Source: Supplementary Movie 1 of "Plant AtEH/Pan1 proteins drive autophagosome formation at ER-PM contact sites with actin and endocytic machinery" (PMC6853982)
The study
The authors study two Arabidopsis proteins, AtEH1/Pan1 and AtEH2/Pan1, relatives of yeast Pan1p and members of the TPLATE complex used in plant endocytosis. They ask where these proteins are in the cell, what they bind, and whether they have a role in autophagy.

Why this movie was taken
It is part of the basic description of where AtEH1/Pan1 is and how it behaves in living cells. Leaf epidermal cells, according to the text of Nicotiana benthamiana, transiently express AtEH1/Pan1 fused to GFP. Green shows the tagged protein; no other marker is visible in the supplied frames. One panel, 100 frames, 512 by 512 pixels. Transiently transformed leaves were generally imaged by confocal microscopy two days after infiltration. Frame interval and scale are not given, and no clock or scale bar is visible.

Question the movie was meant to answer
How is GFP-AtEH1/Pan1 distributed in these cells, and how do the labelled structures behave over time?

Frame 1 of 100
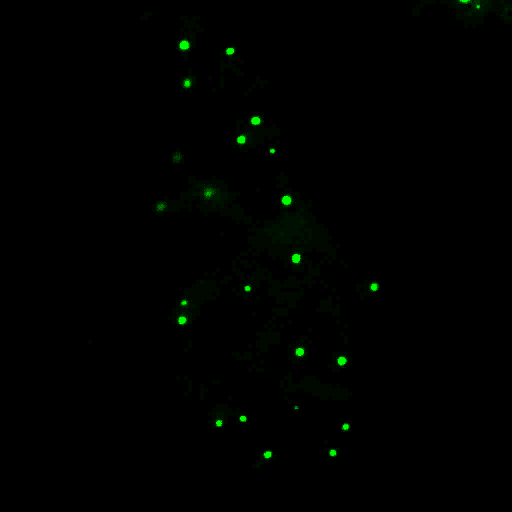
In a leaf epidermal cell, a thin layer of cytoplasm is pressed between the plasma membrane and a large central vacuole, and actin–myosin streaming carries organelles through it. AtEH1/Pan1 normally works here as part of the TPLATE complex. In other work, this complex is recruited from the cytosol to the plasma membrane, where it helps clathrin-coated pits form. EH domains typically bind short NPF motifs in partner proteins, and yeast Pan1p links endocytic sites to actin assembly. The movie asks where the GFP fusion gathers and whether those sites stay anchored, travel or turn over, which bears on whether the protein also serves autophagy.

At the start, the cell has concentrated most of its detectable GFP-AtEH1/Pan1 into about twenty separate bodies, with only a faint haze between them that is probably cytosolic protein. The bodies are compact, differ in size and are sparsely scattered, whereas plant endocytic pits usually form a dense field of tiny cortical spots. They could be endosomal or autophagy-related compartments, membrane-contact sites, or protein-rich assemblies promoted by overexpression; without a second marker or scale, this frame cannot decide. A few dim, diffuse bodies probably lie above or below the focal plane. Motion cannot yet be judged.

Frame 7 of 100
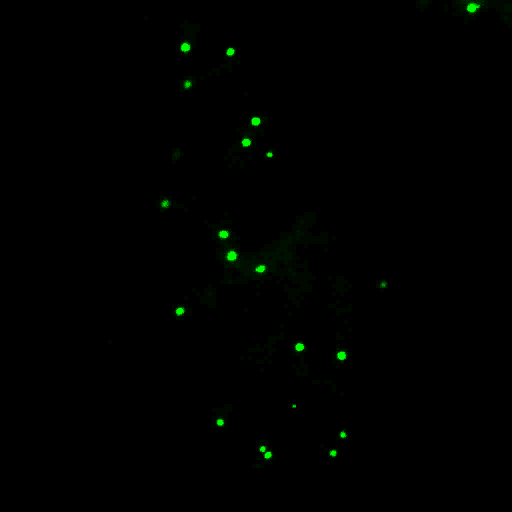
The cell is carrying some GFP-AtEH1/Pan1 bodies through its cytoplasm while others barely move, so they are not all anchored to one static scaffold. In the middle of the cell, one body shifts sideways in a burst and comes alongside another that is moving more slowly. The two stay distinct and continue in the same general direction, while a third, almost still at first, sets off toward them. Near the lower end, another body runs down to a neighbour and touches it, again without visible fusion.

This stop-and-go movement, with the faint cytosolic haze also shifting, fits myosin-driven streaming along actin, either of the bodies themselves or of the cytoplasm around them. Close approach alone does not show tethering or exchange.

One of the initially dim bodies sharpens abruptly, supporting the idea that it lay out of focus. Two small bodies disappear, one beside a larger neighbour. That neighbour does not grow afterwards, so the small one more likely left the focal plane than fused with it, although disassembly remains possible.

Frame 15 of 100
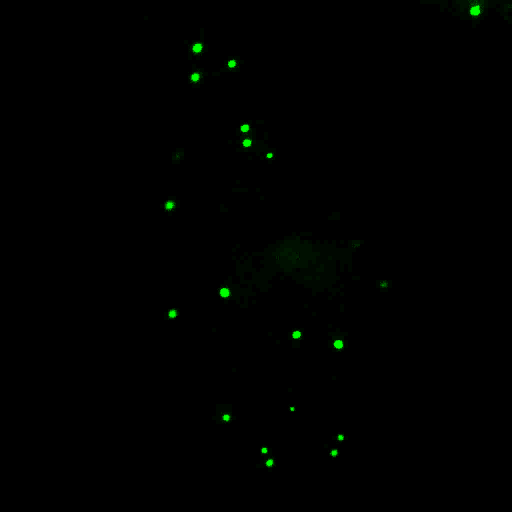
The three bodies that were travelling together in the middle of the cell converge, and within two frames only one remains. For one frame there are two in contact, one of them larger than any of the three had been, as if two had just joined; in the next frame a single body is left. That survivor keeps an ordinary size, with well under the volume of the three bodies combined, through the rest of the interval. If bodies did coalesce here, they did not all pool into this one, so at least one was probably swept out of the focal plane. The survivor pauses, then moves on slowly.

Elsewhere, contact does not lead to merging. The touching pair near the lower end separates again, and two upper bodies draw close yet stay distinct, so proximity is often transient. Two large neighbours shift together almost in parallel, which fits carriage by shared cytoplasm or a common actin track. Meanwhile, the faint haze beside the convergence site redistributes, probably as cytoplasm streams through the focal plane. Most bodies persist, unlike endocytic pits, which typically turn over within tens of seconds, but without a frame interval that comparison is loose.

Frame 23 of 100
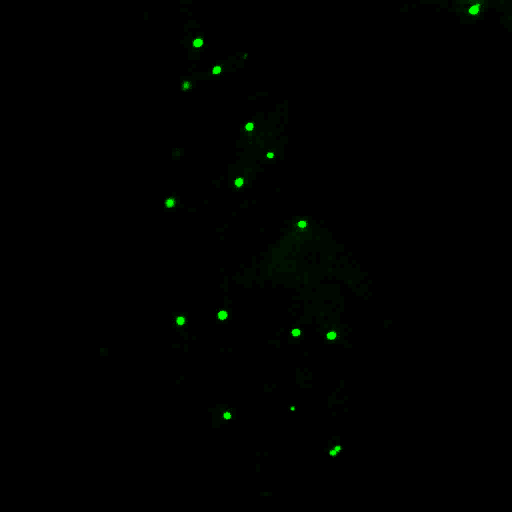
The cell keeps redistributing its GFP-AtEH1/Pan1 bodies individually, and neighbours that seemed paired now part. In the upper group, two closely spaced bodies stay side by side until a late burst carries one away while its partner barely moves. This weakens the idea of a stable link between them and fits intermittent actin–myosin transport or local streaming.

In the middle, a body comes into view, travels quickly to the edge of the cytosolic haze, then lingers at its tip as the haze spreads into a two-armed fan. This is probably cytoplasm reshaping around the vacuole, with the body held or slowed there. A second body appears briefly nearby and is lost, most likely through the focal plane.

Near the lower end, one pair closes up and leaves a single body, which then vanishes. The survivor shrinks over its last frames and never gains its partner's volume, so exit from focus is likelier than coalescence. In the other pair, one body approaches a nearly stationary neighbour until they touch, still as two distinct bodies.

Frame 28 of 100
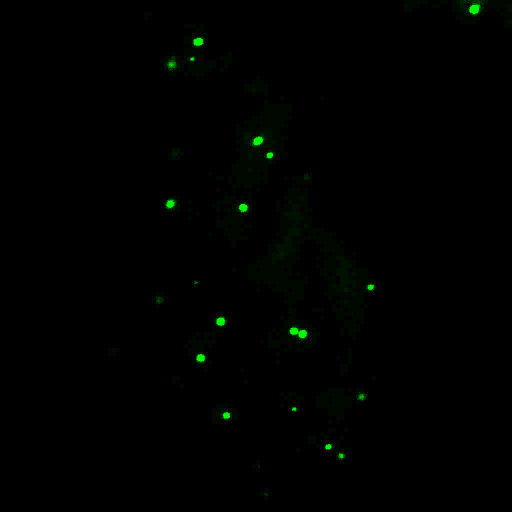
The cell again brings two GFP-AtEH1/Pan1 bodies into contact without visibly merging them. In the central lower pair, one body runs quickly toward its nearly still neighbour, slows as the gap closes, and stays against it for the last few frames, still as two distinct bodies. That could reflect weak adhesion or a shared stalling point on the actin network. Contact remains reversible elsewhere: the touching pair near the lower end parts abruptly. Two other bodies make a fast run and then nearly stop, again fitting intermittent transport or streaming.

The cytosolic haze draws into two narrower arms with a darker gap between, probably as cytoplasm reshapes around the vacuole. The body at its tip moves outward with it, dimming, brightening and dimming again, which suggests focal drift rather than disassembly. Another body appears beside one arm and creeps along its edge. In the upper group, a body nears a dim neighbour and is lost; merging or defocus are both possible.

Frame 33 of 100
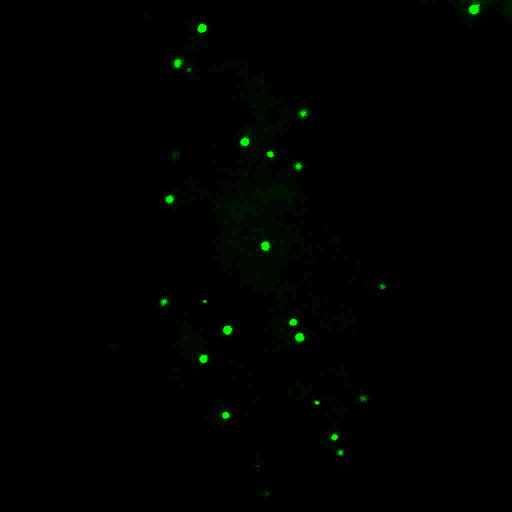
The cell again lets touching GFP-AtEH1/Pan1 bodies part. In the central lower pair, a gap opens within a frame or two, then the smaller body swings around its neighbour without leaving the vicinity. This argues against stable fusion or rigid attachment; a loose tether or a shared eddy of streaming cytoplasm could keep them close. The upper-middle pair also moves apart.

The central body makes a short fast run, nearly stops, then creeps off in a new direction, as if it had changed actin tracks or entered different flow. Meanwhile the two haze arms fade and a broader patch gathers around it. The body at the old arm's tip stays there but dims, so it does not simply travel with that cytosol.

Several faint bodies brighten over a few frames, including two beside the upper haze. Entry into focus is likely, but local AtEH1/Pan1 recruitment remains possible; others dim, so a uniform focus shift does not explain everything.

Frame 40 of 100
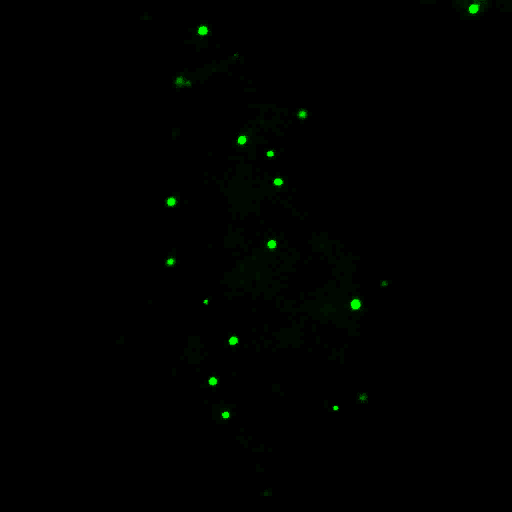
The cell now joins two GFP-AtEH1/Pan1 bodies, as far as this movie can show. The pair in the central lower region sits slightly apart for a few frames. One frame later both are gone and a single, slightly elongated, larger body lies beside their last positions. It is round by the next frame, and its volume, judged from its outline, is close to that of the two together. It stays that large through the interval, which favours coalescence over one partner leaving focus, although the contact itself falls between frames. Liquid-like assemblies or fusing membrane compartments could both do this. The new body runs to the flank in about two fast steps, then nearly stops as an arm of cytosolic haze builds up toward it.

Nearby, one body runs toward a slower neighbour, pauses beside it, then reverses and speeds back past its starting point. Such a reversal fits a switch between actin tracks or opposing streams better than steady one-way flow. A small body lower down makes one quick jump, then stays put, while its two neighbours disappear.

At the flank, one body fades and then brightens as it moves, which favours focal drift over disassembly there. Several bodies barely move throughout, so transport remains selective or local.

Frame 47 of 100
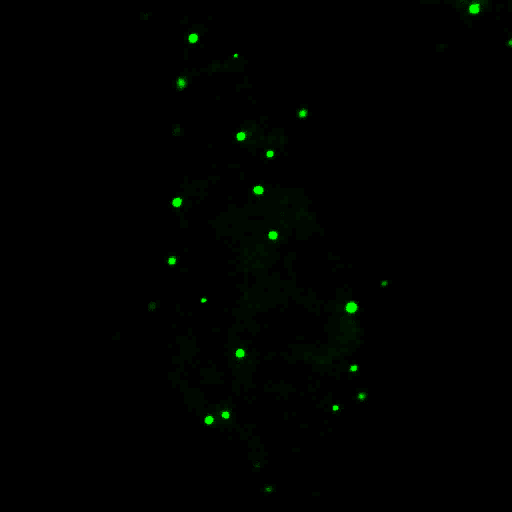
The cell keeps all its bright GFP-AtEH1/Pan1 bodies through this interval, so they behave more like durable compartments or assemblies than like short-lived endocytic pits. The large flank body also keeps its enlarged size, as expected if two bodies joined to make it. Movement stays selective. In the lower left pair, one body runs up to a nearly still neighbour, halts briefly, slips past it in another quick step, then settles on its far side. The two never visibly merge; the neighbour might lie at a slow spot in the flow or on actin, or hold the passer by weak adhesion.

In the middle, one body moves fast sideways and then slows, and later the body below it starts creeping toward it. This staggered timing suggests local actin–myosin transport or flow rather than drift of the whole leaf.

A small body appears below the large flank body and stays nearby, while the haze comes to curve between them. Cytoplasm probably carried it into focus, although new assembly is possible. Several nearly stationary dim bodies brighten, through focus or AtEH1/Pan1 recruitment.

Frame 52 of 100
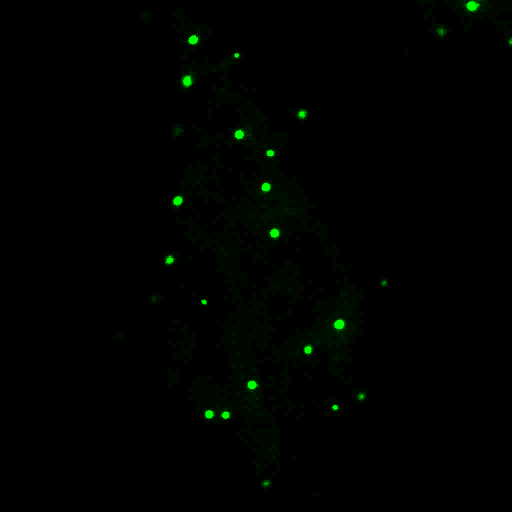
The cell moves three GFP-AtEH1/Pan1 bodies at staggered times while most others barely shift, which again points to local actin–myosin transport or streaming rather than movement of the whole leaf. The small body that had appeared below the large flank body sets off first and travels inward over several frames, slowing at the end. The flank body stays still at first, makes one quick step toward the small body's former position, then creeps inward behind it. Cytosolic haze gathers around and between them, so both may be riding the same stream or actin-lined strand, at different speeds. They stay clearly separate.

The haze also spreads through much more of the cell at the start and stays there, covering clearly more area than before. More cytoplasm has probably come into the focal plane, although a rise in free fusion protein is possible.

The lower central body hardly moves for most of the interval, then accelerates toward the cell's lower end. Such a sudden start suggests motor engagement or entry into faster flow.

The lower left pair stays side by side without merging. The upper left body brightens as it shifts sideways, which fits focal drift. No bright body is lost, further supporting durable compartments or assemblies.

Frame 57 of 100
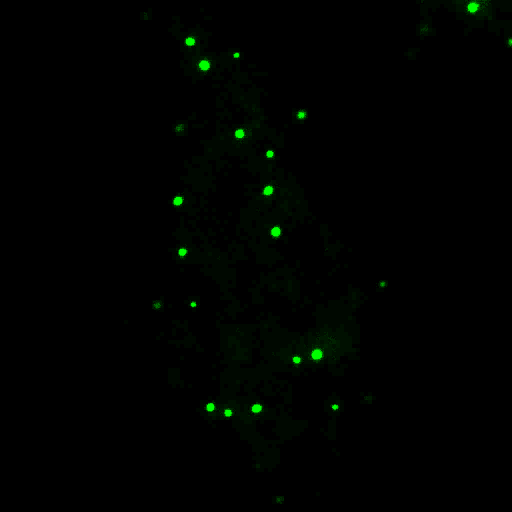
The cell again moves individual GFP-AtEH1/Pan1 bodies in short, separate steps, bringing two closer without merging them. The large flank body creeps at first, then runs inward and nearly reaches the small body ahead, which has only crept along. The faint haze stays mostly behind the large body. That weakens the idea that both simply ride this patch of cytoplasm, and suggests motor pulling or a narrower stream.

In the middle, one body steps toward its neighbour, pauses for about a frame, then returns almost to its start while the neighbour barely moves. This could be bidirectional motion or recoil on an elastic tether; one excursion cannot distinguish them.

The lower central body steps, halts and steps again, ending beside the lower left pair as a third distinct body. In the upper left, another advances stepwise toward its neighbour. Two dim bodies, at the lower flank and far upper side, fade, probably leaving focus, while all bright bodies persist.

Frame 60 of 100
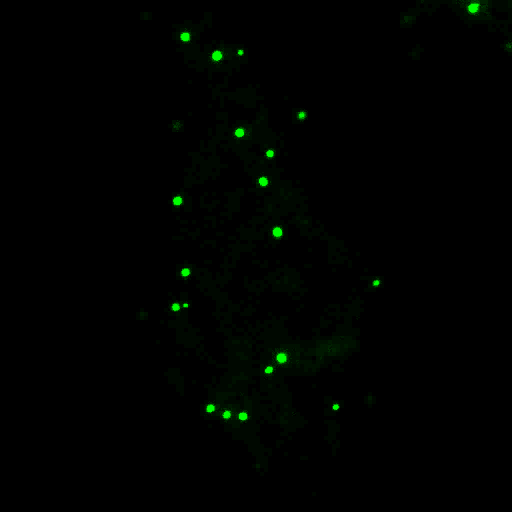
The cell now sends the flank pair of GFP-AtEH1/Pan1 bodies inward in tandem. The larger moves steadily and meets the small one, which has hardly moved; only then does the small body set off ahead at similar speed. Their gap reopens slightly. A push, a loose link or entry into the same narrow stream could explain this, and the trailing arm of cytosolic haze favours a strand of flowing cytoplasm.

On the left flank, a dim body brightens as it travels inward toward a small one, which shrinks to a fainter spot. Opposite changes in adjacent bodies argue against a uniform focus shift; protein transfer is conceivable, but different depths are likelier. Another body accelerates toward them.

The lower central body loops up and back, lining up with its two neighbours without merging. In the upper left, one body leaves its neighbour in a single quick step, then stops, so that approach was also transient. All bright bodies persist.

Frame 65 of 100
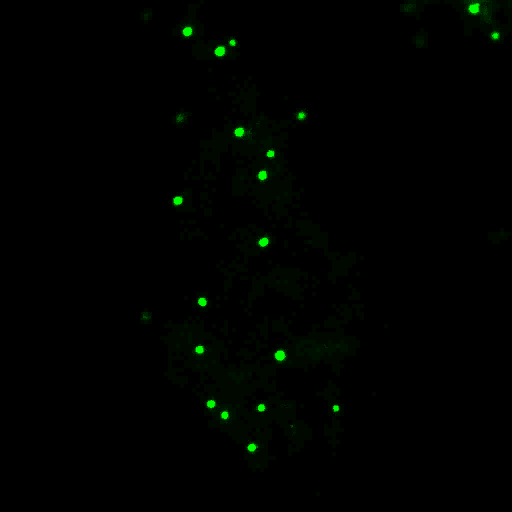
The cell breaks up the flank pair of GFP-AtEH1/Pan1 bodies almost at once. The larger one nearly stops, while the smaller runs on toward the lower end and halts within about two frames. This argues against a stable link and against continued pushing. At the same time, the lower central body leaves its two neighbours and runs to the cell's tip, so a local stream or actin track probably sped up there. The trailing haze arm thins but stays beside the stalled large body.

On the left flank, one body shifts into the place of the faint spot, which vanishes by merging or defocus. The body above it darts in, then slows and stops, while the first continues downward, so transport changes over short distances.

The small body on the opposite flank creeps, then disappears, probably out of focus, so not every bright body stays visible. Near the upper edge, another sharpens as it moves inward. In the middle, a body picks up speed only at the end.

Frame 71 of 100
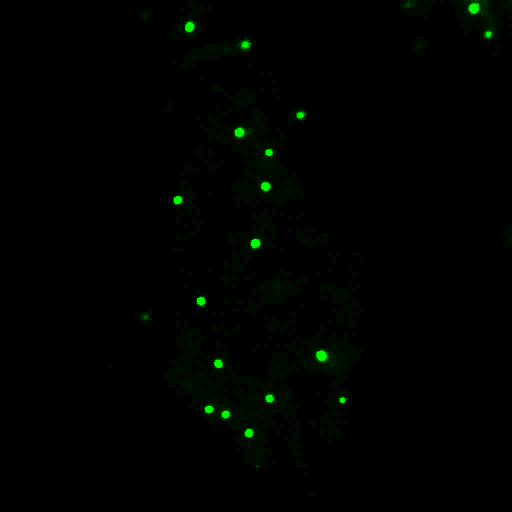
The cell now reverses several recent movements near its lower end, which fits a change in local streaming or a switch to oppositely directed actin tracks. The large GFP-AtEH1/Pan1 body pauses, then steps quickly back toward the flank along the haze arm it had been leaving, and slows to a creep. By the end, the faint cytosol has shortened and gathered around it. The small body that had run ahead and the body at the cell's tip also edge back, by smaller, uneven steps. Such different speeds argue against a rigid shift of the leaf.

In the upper left, the larger body jumps to its small neighbour's position within one frame, and only one remains. Fusion, overlap or defocus are all possible. The survivor stalls, then creeps on ahead of a haze streak and dims, so pooled signal cannot be judged.

On the left flank, one body makes a quick step inward, then slows. A dim body above fades over a few frames, probably leaving focus.

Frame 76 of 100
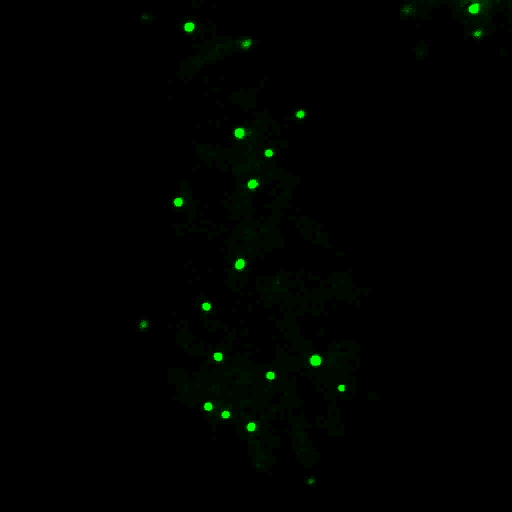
The cell keeps moving neighbouring GFP-AtEH1/Pan1 bodies in opposing directions, which fits local opposing streams or actin tracks. In its lower part, one central body climbs away from the tip, first in a quick step, then steadily after a brief check; the small flank body creeps the same way. Two middle bodies instead step apart, nearly stop, then both shift sideways at about the same time. That shared timing suggests they entered one flow, although two independent steps are possible. The large body only wobbles back and forth, with little net progress, as if held loosely or caught in slack flow.

Near the upper edge, a small body dims and partly recovers while moving toward a larger one, which favours a depth change over disassembly. The upper left survivor stalls and blurs further as its haze streak broadens. A faint body appears beyond the tip and persists, probably coming into focus. No bright bodies visibly merge, and all the large ones remain.

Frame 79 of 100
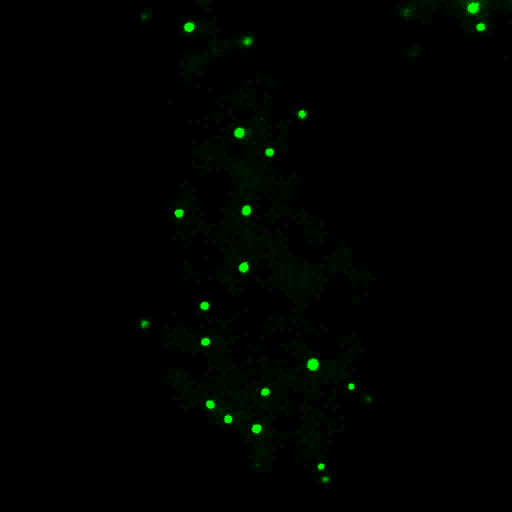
The cell continues to drive its GFP-AtEH1/Pan1 bodies in stop-and-go steps and in opposing directions. One middle body steps toward the tip, stops for a frame, then makes an equal step onward. The flank body beside it creeps, steps and halts a frame earlier. Such offset timing suggests separate actin–myosin engagements or narrow streams rather than one shared flow. Lower down, one body climbs toward a nearly still neighbour, fastest at the end, while another descends.

At the tip, the faint body brightens, a second emerges just beyond it, and both then step inward together within one frame. That pairing suggests one local stream carrying them into focus, and makes new assembly less likely.

Near the upper edge, the small body regains full brightness as it nears its large neighbour, strengthening the case for a depth change. A dim body also sharpens beside the outward-moving small flank body; focus or recruitment could explain it. No bodies visibly merge.

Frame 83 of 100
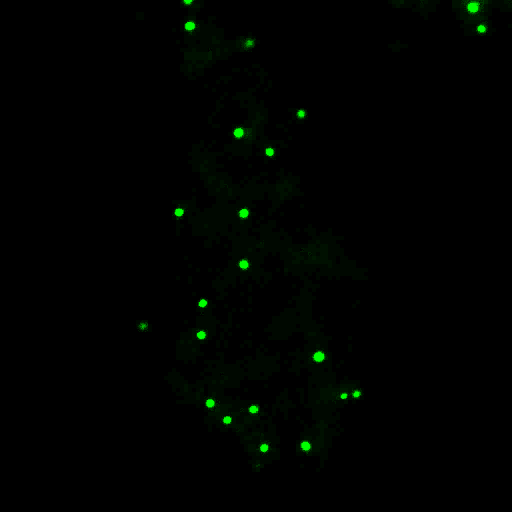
The cell brings two GFP-AtEH1/Pan1 bodies together at the tip in a second possible coalescence. The dim body brightens and touches its small neighbour. One frame later a single, visibly larger body lies just inward, and it stays single as it pauses and then steps further inward. Liquid-like assemblies or fusing membrane compartments could both do this. But the single body is larger than the touching pair would make together, so at least one partner was still coming into focus, and size cannot show whether both are in it.

Beside the flank, the dim body almost vanishes, then a sharp one appears close by while the small body steps inward. If they are the same body, this favours passage through focus over steady recruitment. These two remain distinct, so proximity alone does not cause merging.

Two lower central bodies descend toward the tip, fastest at first, while the large body steps the opposite way, again fitting local opposing streams or actin tracks. Most upper bodies barely move.

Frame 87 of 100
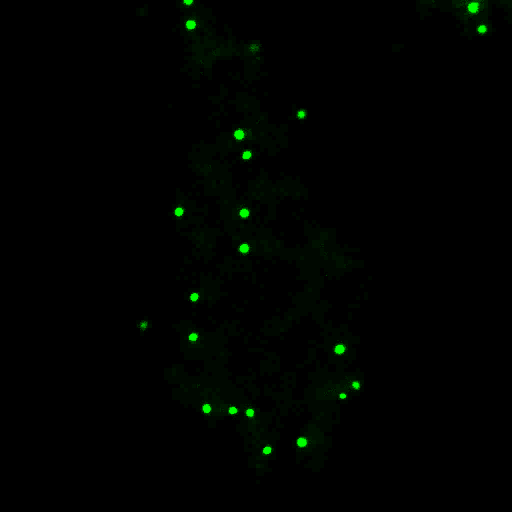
The cell brings two GFP-AtEH1/Pan1 bodies in its upper part very close together, then parts them without merging. The smaller runs quickly toward its larger neighbour, which shifts slightly toward it. They are closest for about one frame, with a thin gap still between them, then draw apart by a short distance that holds. This rebound suggests a near miss in opposing flow or on crossing actin tracks; since they may never have touched, it says little about whether contact leads to coalescence.

The larger body near the tip stays single, round and bright as it creeps inward. That modestly supports the earlier coalescence, although a lost partner cannot be excluded.

In the middle, one body climbs toward an almost motionless neighbour, slowing and stopping before contact. The large lower body checks, then travels in uneven steps toward the flank, while the small flank pair draws apart. In the lower left, two bodies close late but remain distinct. The upper left survivor moves and fades further, probably leaving focus, while the other bodies persist.

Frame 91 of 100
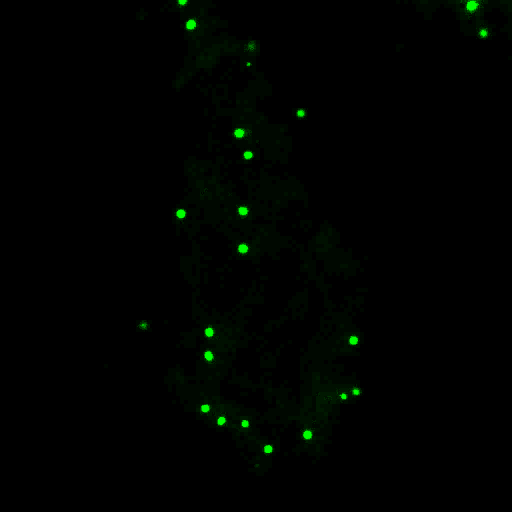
The cell brings several GFP-AtEH1/Pan1 bodies close together without merging them. In the lower left, two bodies touch for one frame, then part, and one continues outward toward the next neighbour, so contact alone is not enough for coalescence. Above them, the lower body of a pair moves first and then stalls, while the upper descends behind it over several frames. Their gap shrinks and both shift inward, which fits offset entry into one local stream or actin track.

The upper left survivor snaps into sharp focus for one frame, then dims again, strongly favouring depth changes over disassembly. A tiny spot then appears just below it and persists. It looks much smaller than the survivor's lost partner did. It could still be that partner returning at another depth, which would weaken fusion there, but another body entering focus or budding is possible.

The body near the tip stays single, and its size varies only slightly. The large flank body looks smaller by the end, probably because it is sinking out of focus.

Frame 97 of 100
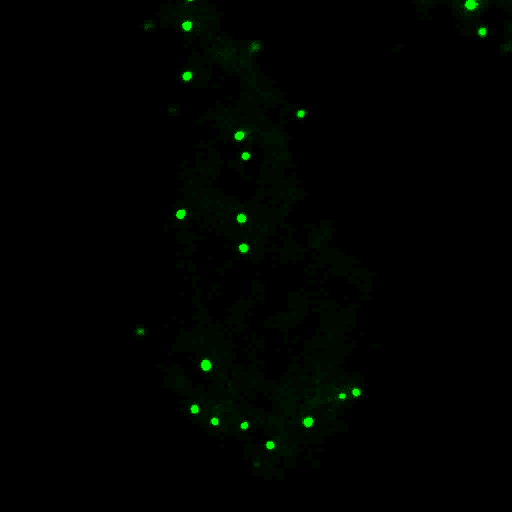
The cell now gives its clearest case for coalescence of GFP-AtEH1/Pan1 bodies. The two bodies descending together in the lower left stay sharp and similar in size. The gap then closes quickly as the upper one swings alongside, and they touch as a distinct pair for one frame. In the next frame a single body lies at the contact site. Its volume, judged from its outline, is about the sum of the two, and it stays large and single for the remaining frames while barely moving. Both partners were in focus just beforehand, so a lost partner is unlikely, and stacking in depth would not enlarge the outline this way. Rapid rounding fits liquid-like assemblies or fusing membrane compartments; the size change cannot tell them apart.

The large flank body fades almost in place over about three frames, while a new one brightens nearly in place in the upper left. Opposite focal shifts are likeliest, but disassembly and recruitment remain possible. The tiny upper left spot approaches its dim neighbour and is lost, so it did not persist. Most other bodies only creep.

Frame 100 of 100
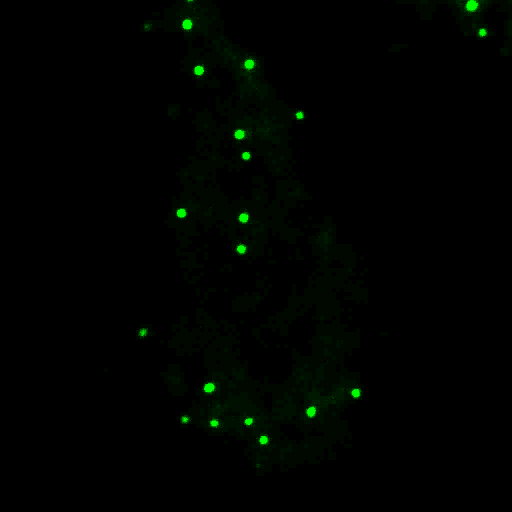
The cell ends the movie still carrying its GFP-AtEH1/Pan1 bodies selectively, and the new lower left body behaves as one unit. It descends steadily for three frames, unsplit and holding nearly all its enlarged size, which strengthens the case for coalescence. The smaller neighbour below it moves outward and dims, probably leaving focus.

At the flank, the larger body takes one quick step toward the close pair, then edges back. The pair's smaller member vanishes within a frame, and in that frame its partner grows by about the missing volume, as fusion would do. But the partner had already been enlarging for several frames and shrinks again in the last one, so a focus change could explain it too. In the upper left, a dim body snaps into sharp focus, pauses, then steps on, more like a depth change than gradual recruitment.

Overall, the fusion protein concentrates in durable, discrete bodies that move stop-and-go, usually separate after contact and sometimes appear to coalesce. This movie alone cannot identify them as endocytic, autophagic or overexpression-driven.

